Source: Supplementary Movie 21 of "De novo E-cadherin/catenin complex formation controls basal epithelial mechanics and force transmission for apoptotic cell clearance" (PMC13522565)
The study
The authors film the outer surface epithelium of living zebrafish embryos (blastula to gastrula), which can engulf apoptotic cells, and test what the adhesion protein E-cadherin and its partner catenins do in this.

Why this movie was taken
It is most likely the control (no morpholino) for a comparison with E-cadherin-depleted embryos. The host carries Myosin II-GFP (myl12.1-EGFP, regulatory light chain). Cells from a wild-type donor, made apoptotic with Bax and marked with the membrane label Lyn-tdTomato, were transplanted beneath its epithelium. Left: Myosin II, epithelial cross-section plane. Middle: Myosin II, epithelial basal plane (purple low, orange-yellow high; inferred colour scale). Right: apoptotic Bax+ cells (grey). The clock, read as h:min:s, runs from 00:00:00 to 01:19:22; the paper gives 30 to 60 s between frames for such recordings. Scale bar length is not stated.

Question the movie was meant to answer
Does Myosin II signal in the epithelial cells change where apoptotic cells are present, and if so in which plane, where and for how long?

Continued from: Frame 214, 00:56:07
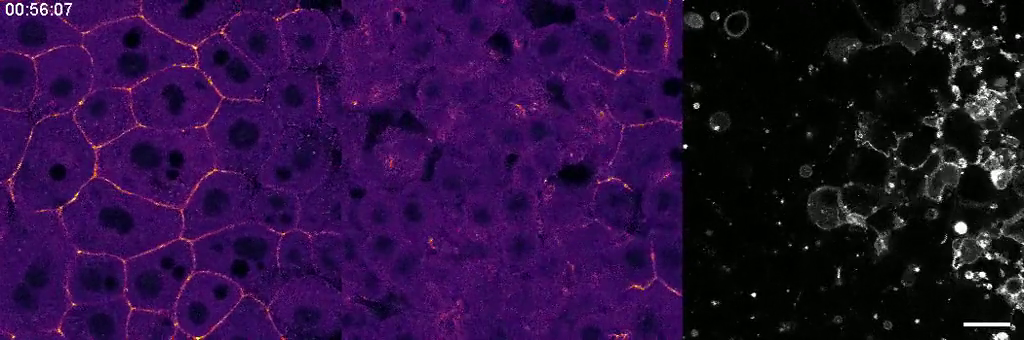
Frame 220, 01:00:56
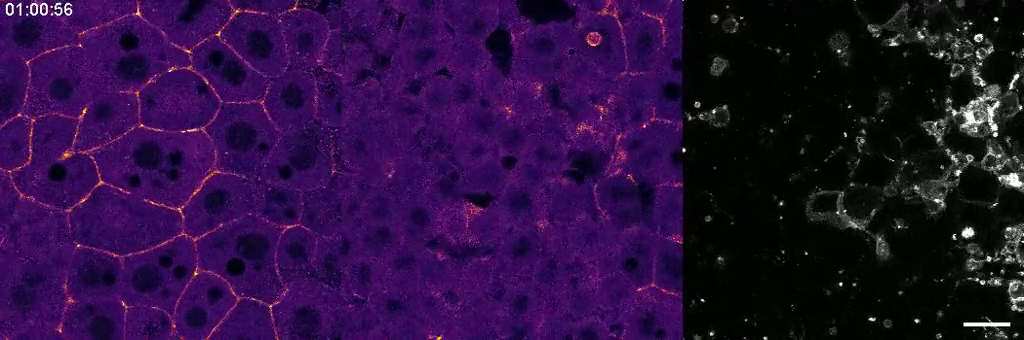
The third suspected mitosis is confirmed, and the epithelium is probably dividing in a wave. In that cell, Myosin II builds a short basal band by 00:59:20, about 7 min after nuclear loss as in the earlier divisions, and the band intensifies at 01:00:08. By 01:00:56 it has gone basally, and a Myosin-lined border crosses the cell body instead. The furrow therefore advances from the basal side, as described for actin rings in this tissue (PMC8034978). One daughter keeps the phagosome taken up at the start.

Two more cells lose their nuclei, one by 00:56:55 and one around 00:57:43. A broad basal Myosin II burst appears beneath each at about that moment, and gaps open around the first, consistent with mitotic rounding. Some target-free bursts in earlier notes may therefore have been mitotic contraction.

A compact Myosin II ring also forms in the basal plane of another cell by 01:00:08, just below its nucleus, and brightens by 01:00:56. It resembles a phagocytic cup; small Lyn-marked debris lies around the site, but I cannot match one body to it. In the donor cluster, an elongated body narrows, lobes and then spreads, without a clear link to epithelial Myosin.

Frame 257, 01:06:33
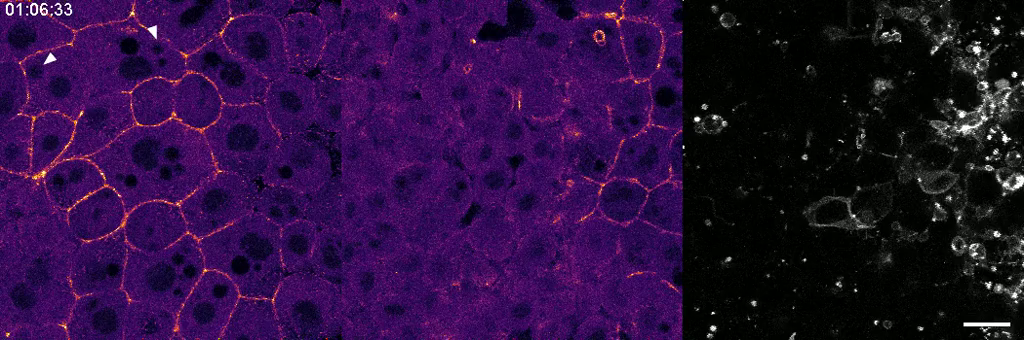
One epithelial cell completes a probable uptake with a clear link between Myosin II and a target. At the first arrowhead, a weak basal Myosin II ring lies over a Bax+ body at 01:03:20. By 01:04:08 the body has shrunk to a faint dot beneath a round hollow, and by 01:04:56 it is gone and a compartment is emerging at the same lateral position in the cell body. At the second arrowhead, Myosin II already lies beside a basal hollow at 01:03:20; a ring then appears beside the nucleus at 01:05:45 and leaves a small uncoated compartment by 01:06:33. That target is uncertain, and the basal focus stays at the edge of a gap instead of travelling with the ring.

A third contact starts in that second cell: a Bax+ body appears beneath it at 01:04:08 under a brief hollow, and a basal Myosin II ring surrounds its position at 01:05:45–01:06:33. Myosin may thus help close or move a cup, then detach.

The two nucleus-free cells also divide. In each, a basal Myosin II band precedes a furrow or border through the cell body. The unmatched basal ring disperses, then reforms nearby by 01:05:45 and strengthens. Outside new borders and a bright vertex beside an earlier division, junctional Myosin II stays steady.

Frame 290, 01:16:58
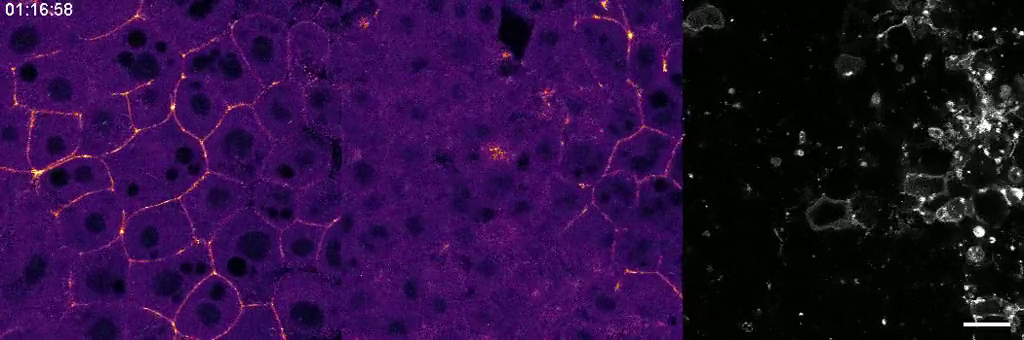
The epithelium adds a third probable phagosome, and this one can be followed from target to compartment. The Bax+ body that lay under a basal Myosin II ring at 01:06:33 fades and is gone by 01:10:33. A round hollow replaces it in the basal plane from 01:09:45 to about 01:12:09, and by 01:14:34 a dark compartment lies beside the nucleus nearly above it. Myosin II is not visible during the later steps. The two earlier new compartments also persist uncoated to 01:16:58.

The unmatched basal ring goes out by 01:08:09 but reforms at 01:11:21–01:12:09, its third appearance at one site, again without a clear new compartment. From 01:13:46 a Myosin II focus tracks the edge of a Bax+ body beside the angular basal gap, so that gap does adjoin a target.

The latest daughters lose their rounded outlines and regain nuclei as they spread back into the sheet. The cell that made the repeated Myosin rings loses its own nucleus by 01:15:22 and has a strong basal burst beneath it at 01:16:58 with no Lyn target, so mitotic entry is the better guess; its compartments remain. Another burst overlies a Bax+ body newly in view, a plausible target contact.

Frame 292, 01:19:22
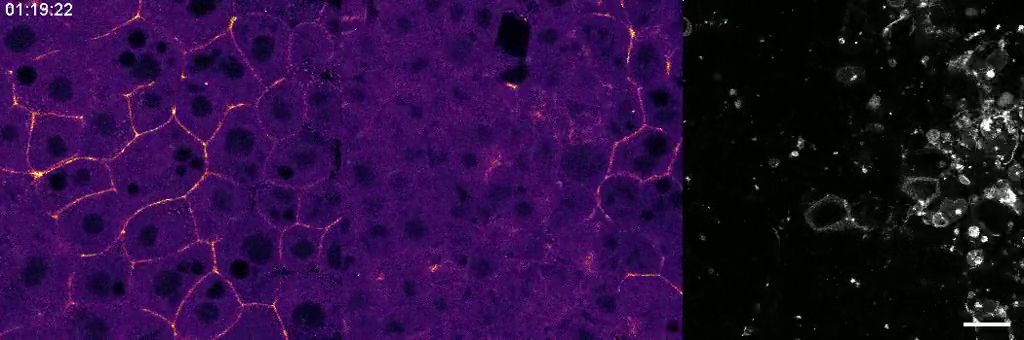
The epithelium ends the recording still working on a target at its basal surface. The Bax+ body beside the angular gap, with Myosin II at its edge since 01:13:46, drifts on, and a second hollow widens over it. Myosin II lines the gap-facing edge of this hollow as an arc at 01:17:46, then concentrates at the opposite edge by 01:19:22. The target shifts in that direction but stays in the donor plane, so this more than 5 min contact may be a slow cup, pushing or an indentation, not a completed uptake.

At the target contact seen at 01:16:58, Myosin disperses by 01:17:46 as the body slides away and leaves the view, favouring transient contact. The strongest burst weakens into a smear; the cell above, which earlier made the repeated rings, still lacks a nucleus, consistent with mitosis, but forms no division band. In the third cell to divide, the daughter that inherited the first phagosome still holds it, about 76 min after it formed.

Established compartments persist uncoated and junctional Myosin II stays broadly steady. Across the movie, most Myosin responses to targets look basal, local and brief, a few rings recur or persist, and only some precede a probable phagosome, while cell division produces similar bursts.

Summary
The surface epithelium of the early embryo acts as a sealed barrier, held by Myosin II-lined junctions, and clears dying cells through its basal surface. Myosin II formed patches, arcs and rings there, and about four in five patches were seen in no more than two successive frames (under about 100 s). Four probable uptakes can be followed from a Bax+ target to an uncoated compartment beside a nucleus. Three began with basal Myosin II over the target (00:00:00–00:03:12, 01:03:20–01:04:56, 01:05:45–01:14:34). The fourth (00:19:14–00:31:16) showed no Myosin above background. Many contacts gave no clear phagosome, and Myosin rings recurred at single sites in at least five epithelial cells. Five cells also divided, two by 00:40:05 and three between about 01:00 and 01:07; a sixth lost its nucleus at 01:15:22. The first phagosome lasted about 76 min and passed to one daughter.

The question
Partly. In this recording, which its title card labels as control embryos, Myosin II changes near some apoptotic targets, mainly in the basal plane directly over or beside them. About a third of basal patches lay at or beside Lyn signal, against a fifth expected for random positions, so the link is real but modest. Most patches lasted one to two minutes or less; one ring lasted over 7 min, though its target was hidden. Rings can extend into the cell body (00:08:01, 00:16:50, 00:23:15, 01:05:45), but most settled compartments lack a coat. Junctions show no target-linked surge, although new division borders and some late vertices brighten. Bursts do not reliably predict uptake, one uptake showed none at 48 s sampling, and mitosis produces similar ones. The movie shows association, not that Myosin II is required, and says nothing alone about E-cadherin. In other phagocytes, Myosin II helps close cups (PMC8585483, PMC9485704).

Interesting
1. Myosin II rings returned at one site in several epithelial cells; in two, the ring lay at or under a compartment already there (00:21:38–00:44:54, 00:40:53–00:46:30). They could be failed cups, nibbling, or coats flashing on phagosomes, as actin does in macrophages (PMC2920849). I am confident of the recurrence, not its cause. Filming membrane, actin and target together in fast three-dimensional stacks would separate these.

2. An epithelial cell kept its phagosome through mitosis and one daughter inherited it (00:03:12 to 01:19:22). Clearance may therefore be passed through cell lineages. Confidence is high for the inheritance, lower for the contents. Photoconverted targets and acidification sensors could track digestion through division.

3. In all five divisions a basal Myosin II band appeared about 7 to 8 min after nuclear loss and before a complete border crossed the cell body. Basal-first furrowing is known in this tissue (PMC8034978); it might preserve the apical seal, which is a guess. Because nuclear loss also brings basal bursts, target responses should be scored only in cells with a nucleus. Imaging junction markers and barrier tracers would test the seal, and whether dividing cells pause uptake.

